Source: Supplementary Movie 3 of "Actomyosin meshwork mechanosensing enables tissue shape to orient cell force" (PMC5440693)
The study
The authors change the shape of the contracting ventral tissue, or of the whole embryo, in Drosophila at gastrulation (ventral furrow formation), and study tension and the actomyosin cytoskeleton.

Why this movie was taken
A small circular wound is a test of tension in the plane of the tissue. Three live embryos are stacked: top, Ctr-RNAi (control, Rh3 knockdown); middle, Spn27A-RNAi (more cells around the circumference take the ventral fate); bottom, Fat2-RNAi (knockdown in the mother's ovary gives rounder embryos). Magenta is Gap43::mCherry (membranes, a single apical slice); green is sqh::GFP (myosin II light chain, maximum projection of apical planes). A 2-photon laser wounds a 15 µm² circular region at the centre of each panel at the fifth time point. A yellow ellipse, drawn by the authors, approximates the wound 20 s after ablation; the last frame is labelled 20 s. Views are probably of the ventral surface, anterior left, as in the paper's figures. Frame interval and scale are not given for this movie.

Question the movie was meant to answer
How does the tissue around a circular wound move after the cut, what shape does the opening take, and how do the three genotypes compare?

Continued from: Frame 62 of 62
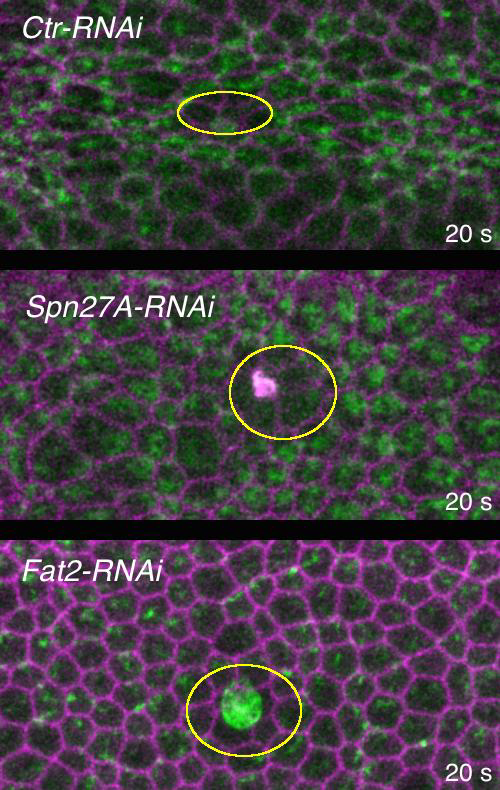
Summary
Ventral cells pull on one another through medial-apical actomyosin, so cutting the cortex releases in-plane tension and the surrounding sheet retracts. Before the cut (frames 1-4), control cells were stretched lengthwise and still narrowing across. Spn27A-RNAi apices were myosin-rich across nearly the whole field, and Fat2-RNAi cells were regular polygons with sparse foci. At the cut (frame 5), the control sprang apart lengthwise by about 7%; the other two showed no such jump. By the authors' 20 s stills, each sheet had a myosin-poor zone still crossed by Gap43 borders, so weakened cortex rather than an empty hole.

The stills match frame 15 in the control and 16 in Spn27A-RNAi, or about 2 s and 1.8 s per frame if 20 s counts from the cut. The Fat2-RNAi still matches frame 6, so its frames are probably much further apart. Later, Fat2-RNAi apices accumulated myosin and became uneven by frame 43. The control midline sank between myosin-rich lips (frames 37-47). The round Spn27A-RNAi patch grew until about frame 49 and lasted to frame 60. No wound gained a closed purse string.

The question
The movie answers partly. The control recoils at once and lengthwise, and its sides keep converging. Its 20 s ellipse is a little over twice as long head-to-tail as across; Fat2-RNAi's is about a quarter longer and Spn27A-RNAi's about an eighth. Spn27A-RNAi tissue widens slowly by a few percent in both directions (frames 16-26). Fat2-RNAi tissue first converges around the circumference (frames 6-11), then widens in both directions (frames 16-26). The altered embryos thus open more evenly, consistent with tissue geometry setting tension anisotropy. The Fat2-RNAi 20 s ellipse precedes visible outward movement, so it is the weakest evidence. There is one embryo per genotype, probably at different stages, so absolute tension cannot be compared.

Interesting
The wounded control stretch sinks later than the ends in view (frames 37-47, roughly 64-84 s). Intact cortex may be needed locally for timely folding, but furrowing may also be naturally uneven. Confidence is low to moderate. Compare cuts at different positions with unwounded embryos, using cross-sectional imaging.

A one-sided myosin arc forms beside the Fat2-RNAi wound (frames 28-45), and a broken one along the Spn27A-RNAi patch from about frames 25-31, covering half its edge by frame 60. They could be existing cortex pulled taut or wound-induced recruitment. The arcs are clear, the cause uncertain. Photobleach an arc and follow its recovery alongside a Rho1 activity sensor, and block Rho kinase after cutting.

Fat2-RNAi cells near the wound lose apical myosin by frame 19 and some regain it by frames 25-31, while myosin rises across the sheet. Neighbours may relax temporarily without halting developmental activation, though pulsing could explain the loss. Confidence is moderate for recovery, low for cause. Track myosin and apical area per cell by distance from the cut, with unwounded, stage-matched controls.

